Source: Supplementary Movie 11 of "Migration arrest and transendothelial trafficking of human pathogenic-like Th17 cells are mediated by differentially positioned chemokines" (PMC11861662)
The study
The authors sort human blood CD4+ T cells by their chemokine receptors CCR6 and CCR2, perfuse them through flow chambers lined with cytokine-activated human endothelial cells, and block single receptors or ligands to test what each does in T cell trafficking.

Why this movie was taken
It is the treated half of a pair; Supplementary Movie 10 is the control. The T cells are CCR6-high CCR2+ cells from a healthy donor. The monolayer is primary human umbilical vein endothelial cells (HUVECs) activated with TNF-α for 18–20 h, then pre-treated for 2 h with an antibody neutralising CCL20, the chemokine ligand of CCR6; antibody was kept in the medium during the assay. Single panel, transmitted-light DIC, 20× objective, no fluorescent marker; grey levels report optical relief, not a molecule. Flow is 0.75 dyne/cm² for 4 min, then 3 dyne/cm² for 16 min. Acquired at four frames per second, but this file has 99 frames over about 20 min (about 12 s apart). Printed clock 0:00:00 to 0:19:59; scale bar 100 µm.

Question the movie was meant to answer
How do these T cells interact with the endothelial layer under flow when CCL20 is neutralised?

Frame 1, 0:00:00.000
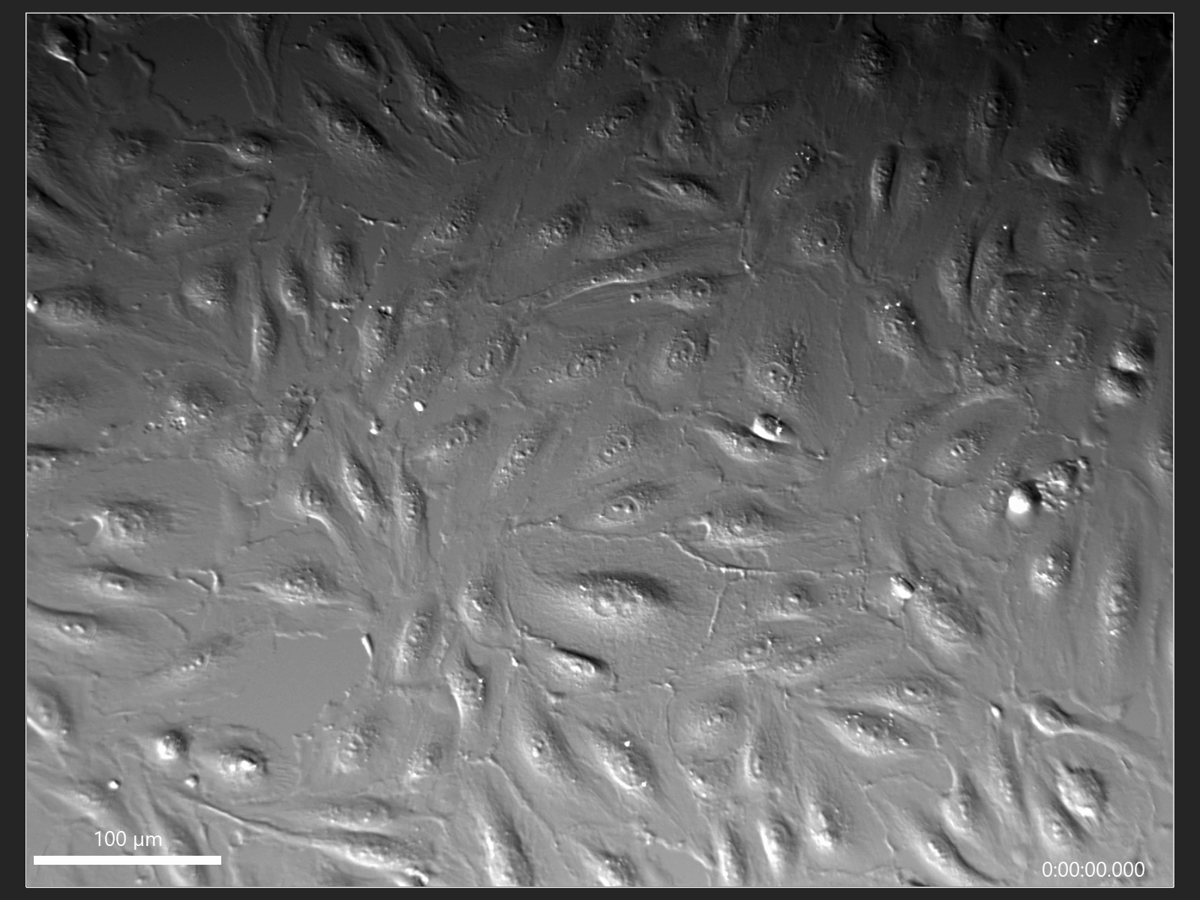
The TNF-α-activated HUVEC layer stands in for an inflamed venule wall, and it is at its starting state, with no clear population of attached T cells yet. The endothelial cells are spread and flat, with granular cytoplasm around nuclei whose nucleoli show in relief, and thin overlapping borders join most neighbours. The layer is not fully closed: a cell-free patch some 60 µm across remains at lower left. A few tall, rounded bodies sit on the layer; some are larger than a typical lymphocyte and are probably rounding or dying endothelial cells, though an early-arriving T cell cannot be excluded from one frame.

From other work, TNF-α makes endothelium display E-selectin, VCAM-1 and ICAM-1 and produce chemokines, including CCL20. T cells tether and roll, then chemokine held on the endothelial surface signals through their G-protein-coupled receptors to activate integrins, so that they arrest, flatten, crawl and cross. Here CCL20 is neutralised, removing the CCR6 signal while leaving CCR2 and the adhesion molecules available. The test is which step falters: capture, firm arrest, or crossing. Low shear for 4 min favours capture; the later fourfold rise will challenge weakly held cells.

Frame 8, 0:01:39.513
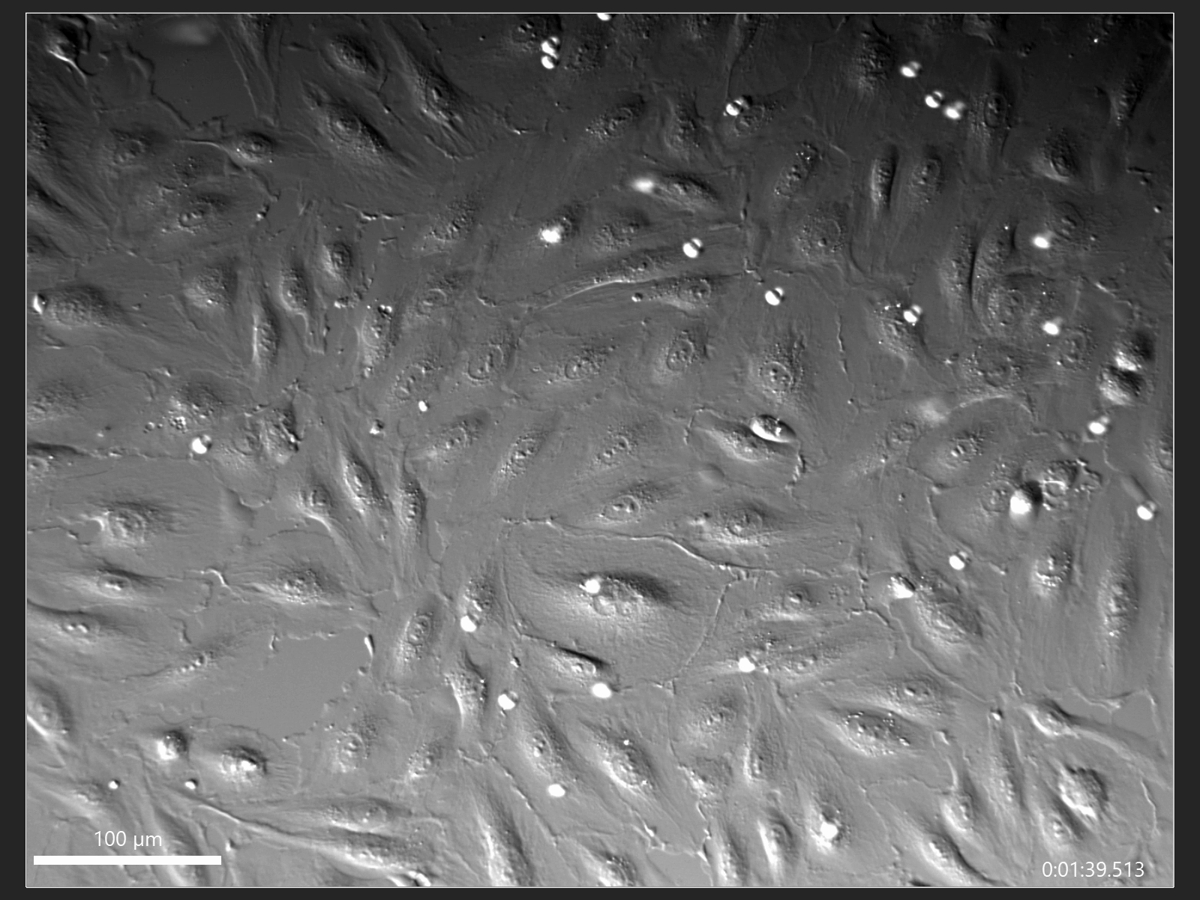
The first T cells have reached the endothelium and are being captured at low shear, so neutralising CCL20 has not abolished capture. Blurred bodies pass just above the layer by about 28 s. By 1:39 some two dozen cells, each about 9 µm across, are on or close to the surface, a few still blurred by motion.

Their bonds vary in lifetime. Several cells seen at 1:11 have left their positions by 1:25, whereas others barely move for 14–28 s or creep several micrometres, mostly in one direction, presumably downstream. Short-lived bonds of E-selectin, and of VCAM-1 with α4 integrin, probably do this braking. The near-stationary cells may have their integrins activated through CCR2 or another receptor, but such brief holding is not yet proof of firm arrest.

Most remain rounded and strongly refractile, with no clear flattening or crossing. The tall bodies present at the start mostly stayed put, supporting their reading as endothelial cells. Without the control, capture efficiency cannot be judged.

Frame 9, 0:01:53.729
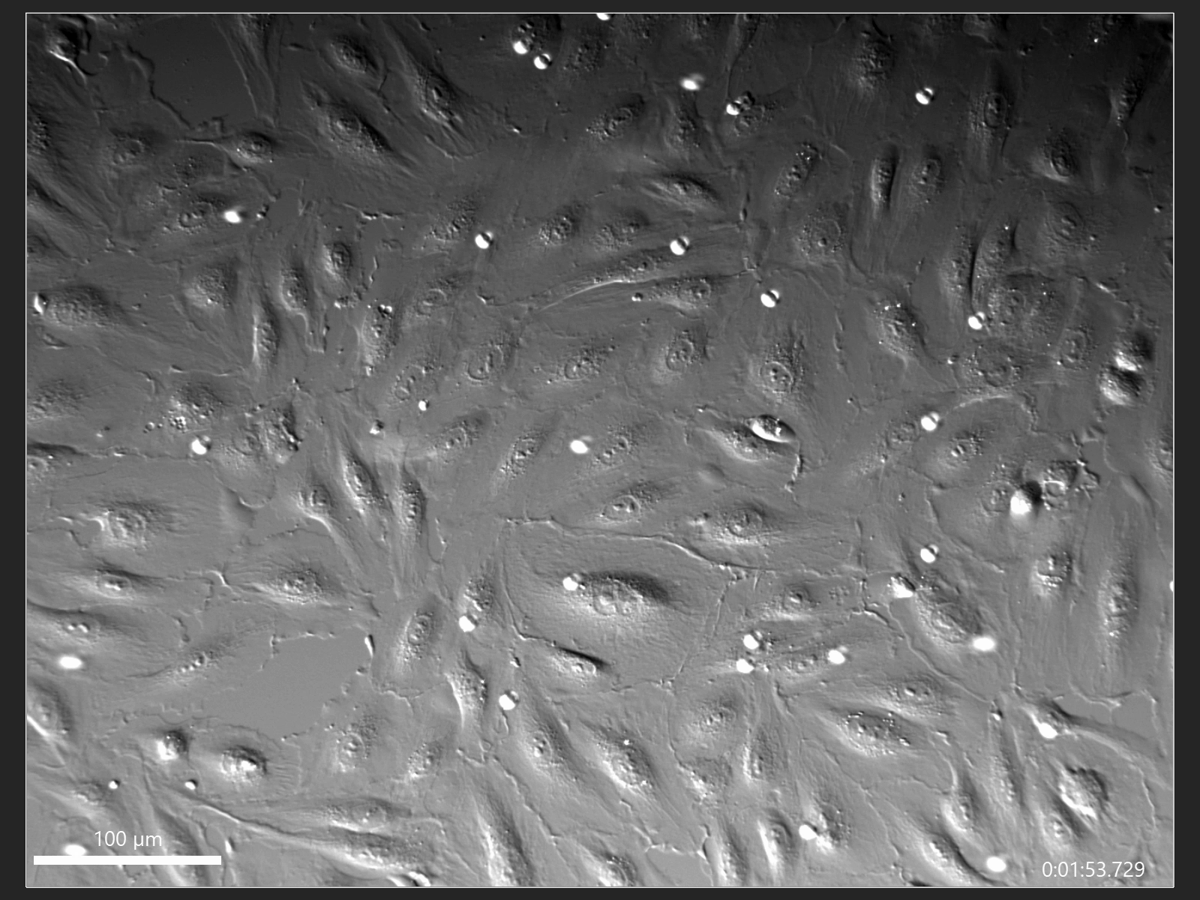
The T cells are now sorting into rollers and held cells, with adhesion still dominated by turnover. About two dozen occupy the endothelium, as before, but roughly half the earlier positions are empty and similar numbers of cells appear elsewhere, so arrivals roughly balance departures or onward rolling.

Some cells can be followed with fair confidence: they shift 7–15 µm in 14 s, all in the same direction, averaging about 0.5–1 µm/s. That shared direction strengthens the downstream reading. A free cell would be carried far faster near the wall, so bonds, probably E-selectin and α4 integrin–VCAM-1, must be forming and breaking repeatedly. Other bodies are smeared along this same axis and are evidently moving faster.

About five T cells stay within a micrometre or two, so some can hold at low shear despite CCL20 neutralisation. CCR2 or another chemokine receptor may be activating their integrins, but selectin bonds alone could also hold them this briefly. None has clearly flattened or crossed.

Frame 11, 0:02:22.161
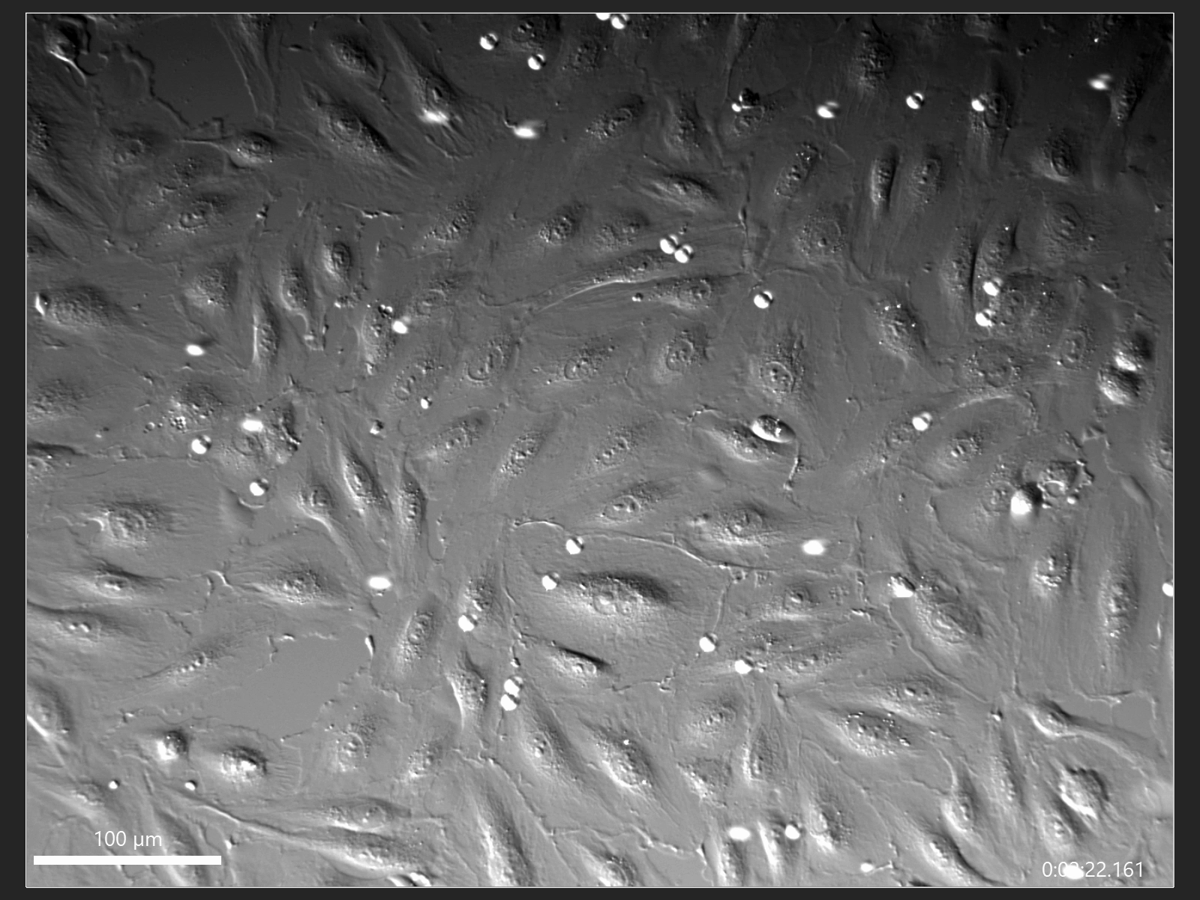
The T cells are settling into a graded braking, and one has already gone beyond holding. Near the upper edge, a T cell held as a sphere since 1:11 is now low and irregular, and has advanced about 3 µm upstream and across the flow since 1:53. Drag cannot do this, so it has probably polarised and begun actin-driven crawling. In other work, CD4+ T cells on HUVECs first crawl upstream, which needs LFA-1 and ICAM-1 (PMC6527389).

At least three rounded cells stay within a micrometre or two for the whole 28 s, longer than the brief holds described earlier, so integrin-supported arrest is more plausible for them despite CCL20 neutralisation. Several others creep only 4–9 µm downstream, and one near the upper edge rolls steadily at about 0.6 µm/s.

Braking is not one-way: a cell on the large central endothelial cell moves about 10 µm and then nearly stops, whereas another speeds up from roughly 0.5 to 1 µm/s. Other cells leave their positions entirely. In three places a T cell now sits beside a slower or held one; capture by the adherent cell, a locally adhesive endothelial patch, or chance could explain this.

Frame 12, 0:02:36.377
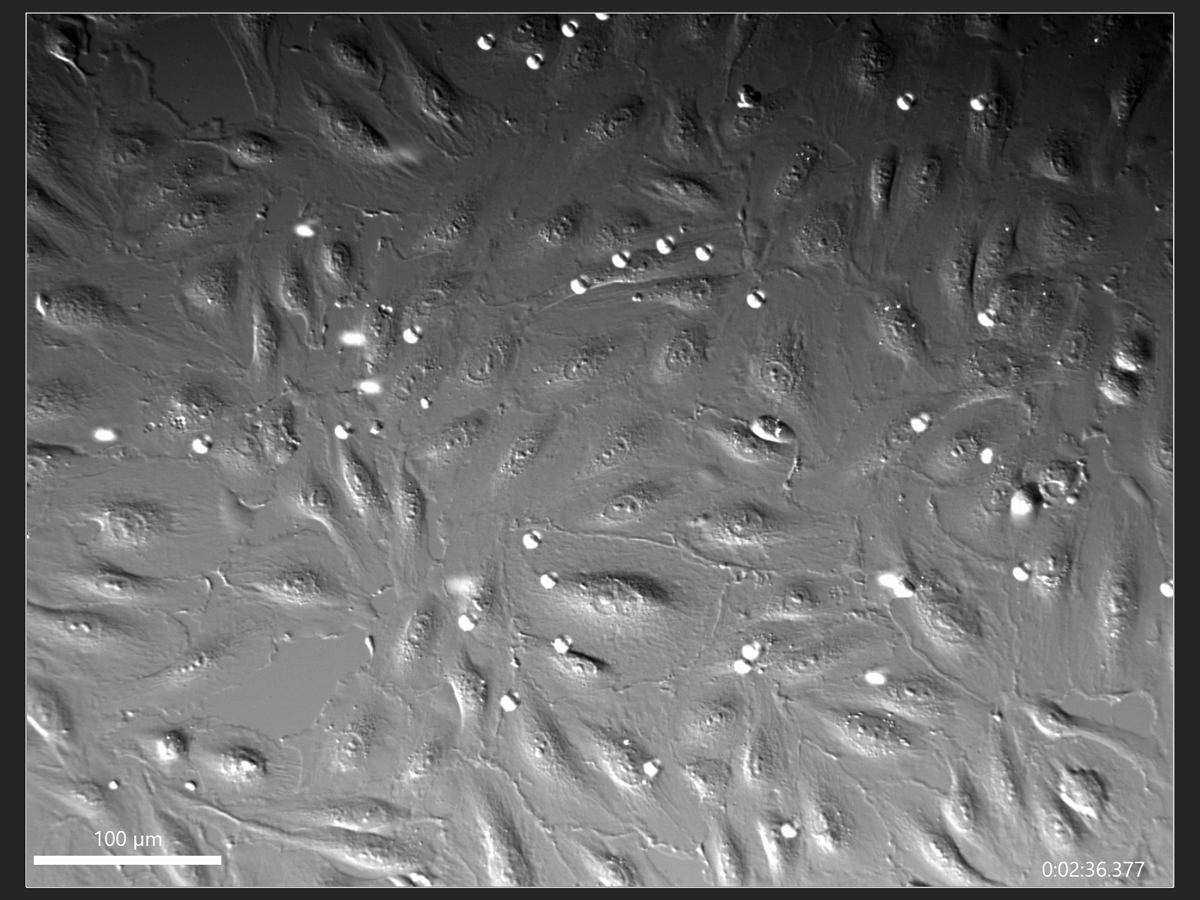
More T cells are now holding firm on the endothelium, so low-shear braking is maturing towards arrest despite CCL20 neutralisation. About ten stay within 1–2 µm over this 14 s, including two beside the large central endothelial cell, while a few others creep only 3–5 µm downstream. Integrins activated through CCR2 or another receptor could explain this, though longer holding must separate arrest from slow selectin bonding.

Turnover continues alongside. In four close pairs, one T cell remains but its partner has gone; one remaining cell already has a new neighbour. Contact with a held cell is therefore not enough to retain another.

Four T cells now line up along one slender endothelial cell, where only a pair sat before. That endothelial cell may carry more adhesion molecule or chemokine, or the held cell may help capture others; chance remains possible. The polarised T cell near the upper edge advances another 3 µm upstream and across the flow (0.2 µm/s), which confirms active crawling at low shear. The other attached cells still look rounded.

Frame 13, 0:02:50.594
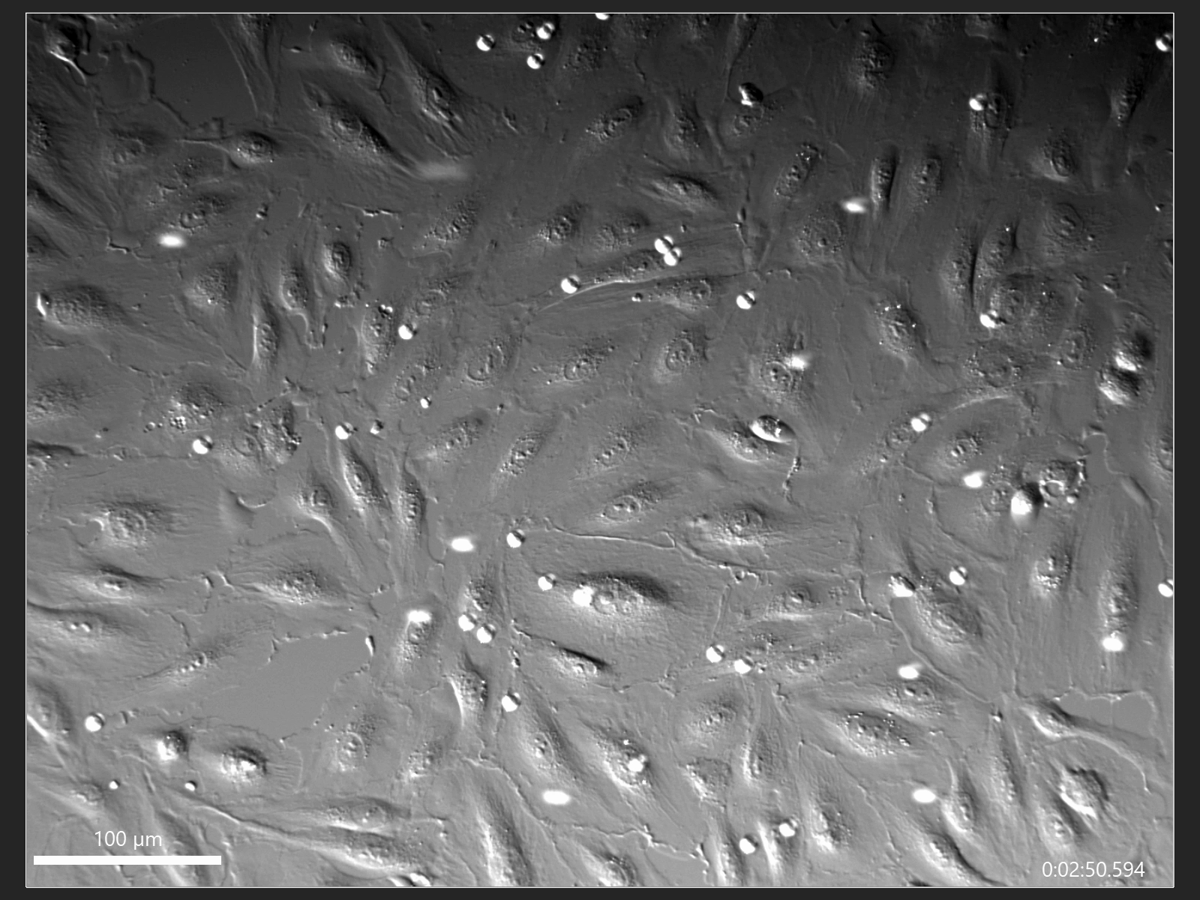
The T cells are separating further into a held group and a rolling group, so arrest is consolidating at low shear despite CCL20 neutralisation. About a dozen or more cells stay within 1–2 µm, several of them at sites occupied in the previous frame. Integrins activated through CCR2 or another receptor probably hold these, although the rise in shear has yet to test them.

Rolling and release continue. In one touching pair, a partner has probably rolled about 18 µm downstream (1.3 µm/s) while the other stayed, so adhesion differs even between neighbours on the same patch. The row of four has broken up: one cell holds, another has apparently rolled into contact with it, a third creeps about 6 µm and one has left. That row was therefore at least partly passing traffic. Beside the large central endothelial cell, one T cell remains but another slips about 8 µm, so some earlier "firm" holds were only pauses. Only the polarised T cell near the upper edge is clearly crawling, a further 3–4 µm upstream and across the flow; the rest look rounded.

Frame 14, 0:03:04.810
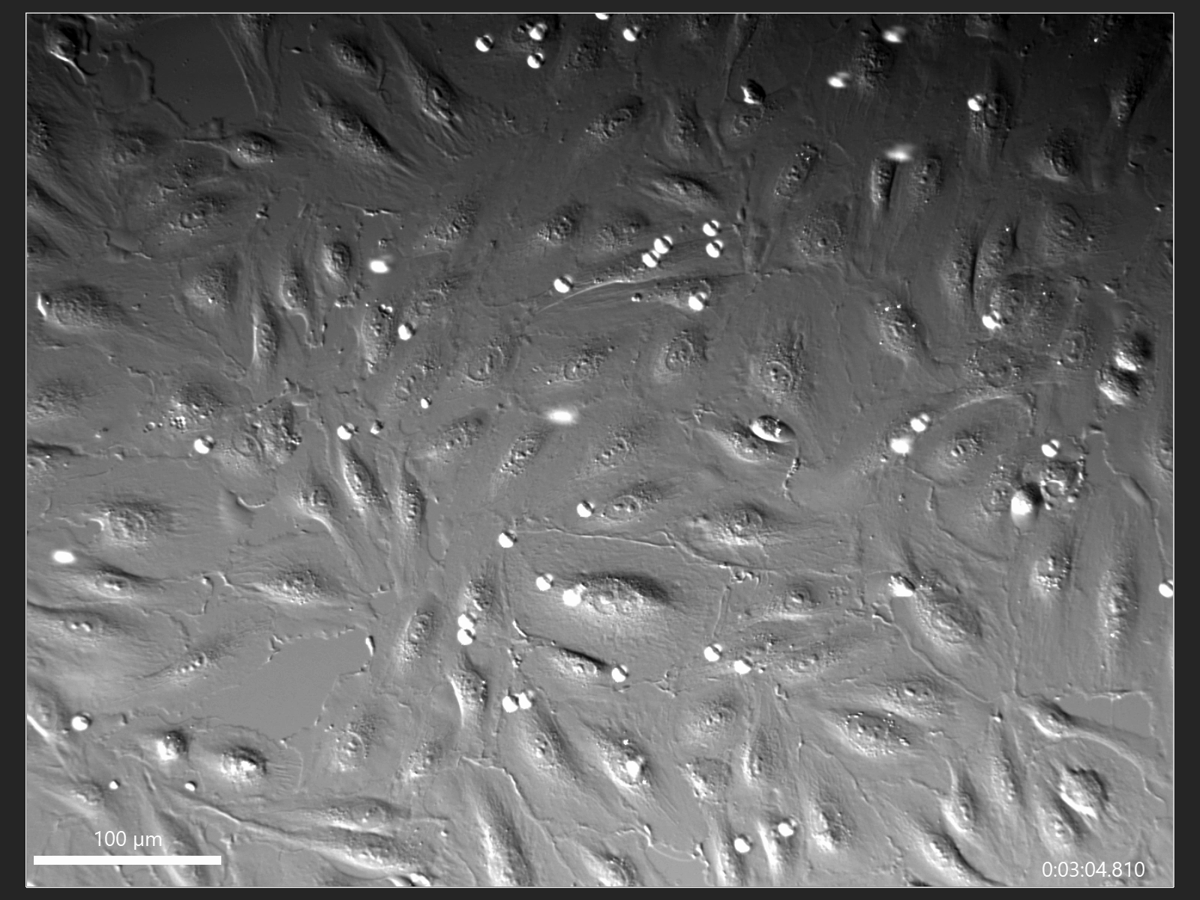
Low-shear adhesion is still building on the CCL20-neutralised endothelium, but through both arrest and continued slow rolling. About a dozen T cells stay within 1–2 µm over these 14 s, many at sites already held in the previous frame. Such repeated holding favours activated integrins over chance pauses, with CCR2 a plausible trigger. Others creep 4–7 µm downstream, including one beside the nucleus of the large central endothelial cell.

The slender endothelial cell that lost its row has gathered T cells again: two new arrivals sit near its upstream end, and another cell lies on its neighbour. Repeated recruitment strengthens the idea of a locally adhesive patch or capture by resident T cells. It slows cells more than it arrests them: in the touching pair, one cell has probably slipped about 11 µm past its partner, which crept only 2–3 µm.

Two other held cells gain neighbours, while some upstream attachments disappear. The crawler near the upper edge advances about 3 µm, mostly upstream; all others remain rounded, and none has crossed.

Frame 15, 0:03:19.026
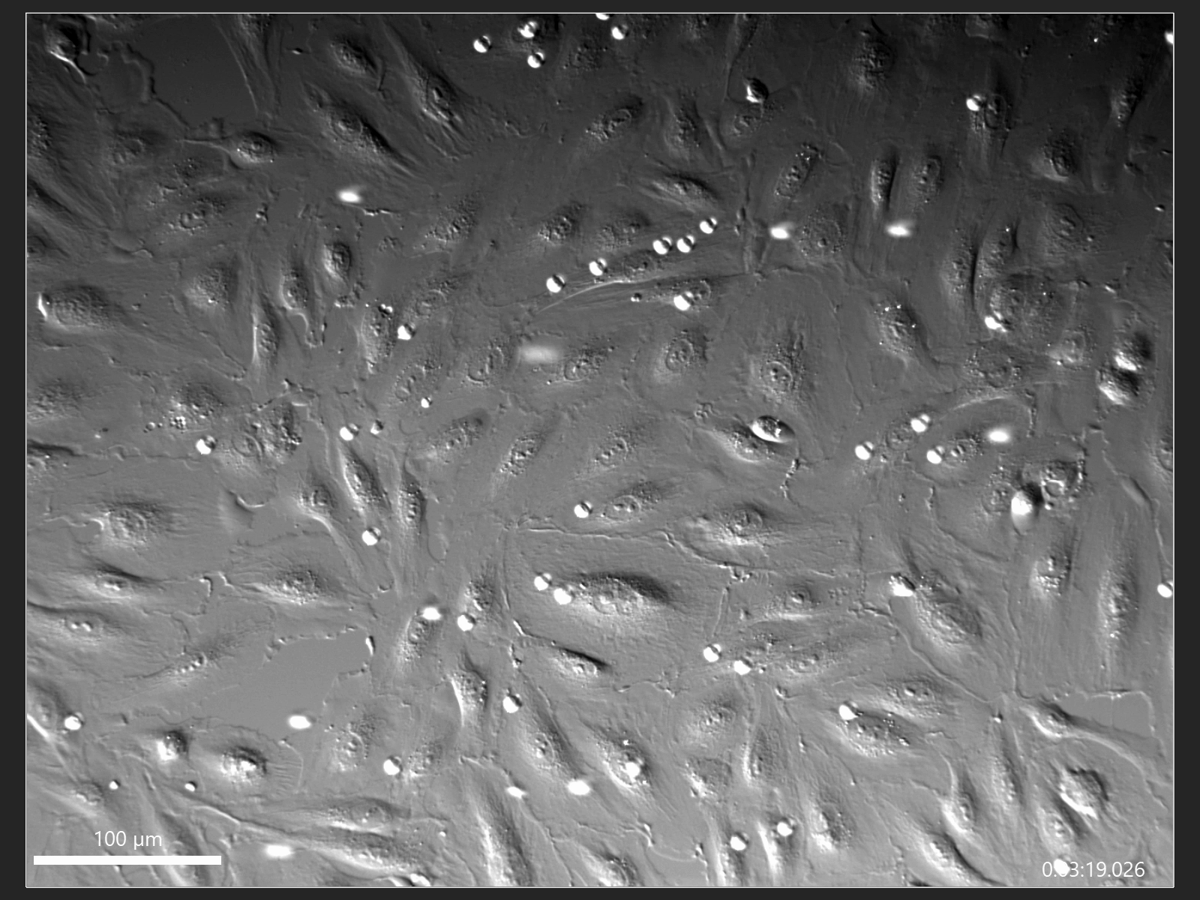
The held group of T cells has grown: some 15–18 stay within 1–2 µm over these 14 s, many at sites already occupied in earlier frames. Integrin-supported arrest at low shear, perhaps triggered through CCR2, is therefore increasingly plausible with CCL20 neutralised. The shear step is still to come.

The slender endothelial cell now carries five T cells in a line, and they differ sharply. Two hold; one creeps about 4 µm; another has probably rolled about 16 µm, and the partner from the close pair about 28 µm (2 µm/s). The same surface thus supports both arrest and fairly fast rolling, so differences between T cells, such as integrin activation state, may matter as well as local endothelial adhesiveness.

Release also continues. Near the lower centre, two close pairs have each lost one member while the other stays, and single cells have left elsewhere. New cells appear at similar numbers. The polarised T cell near the upper edge crawls about 2 µm further upstream, so arrest has matured into locomotion in at least one cell; the others remain rounded, with no crossing.

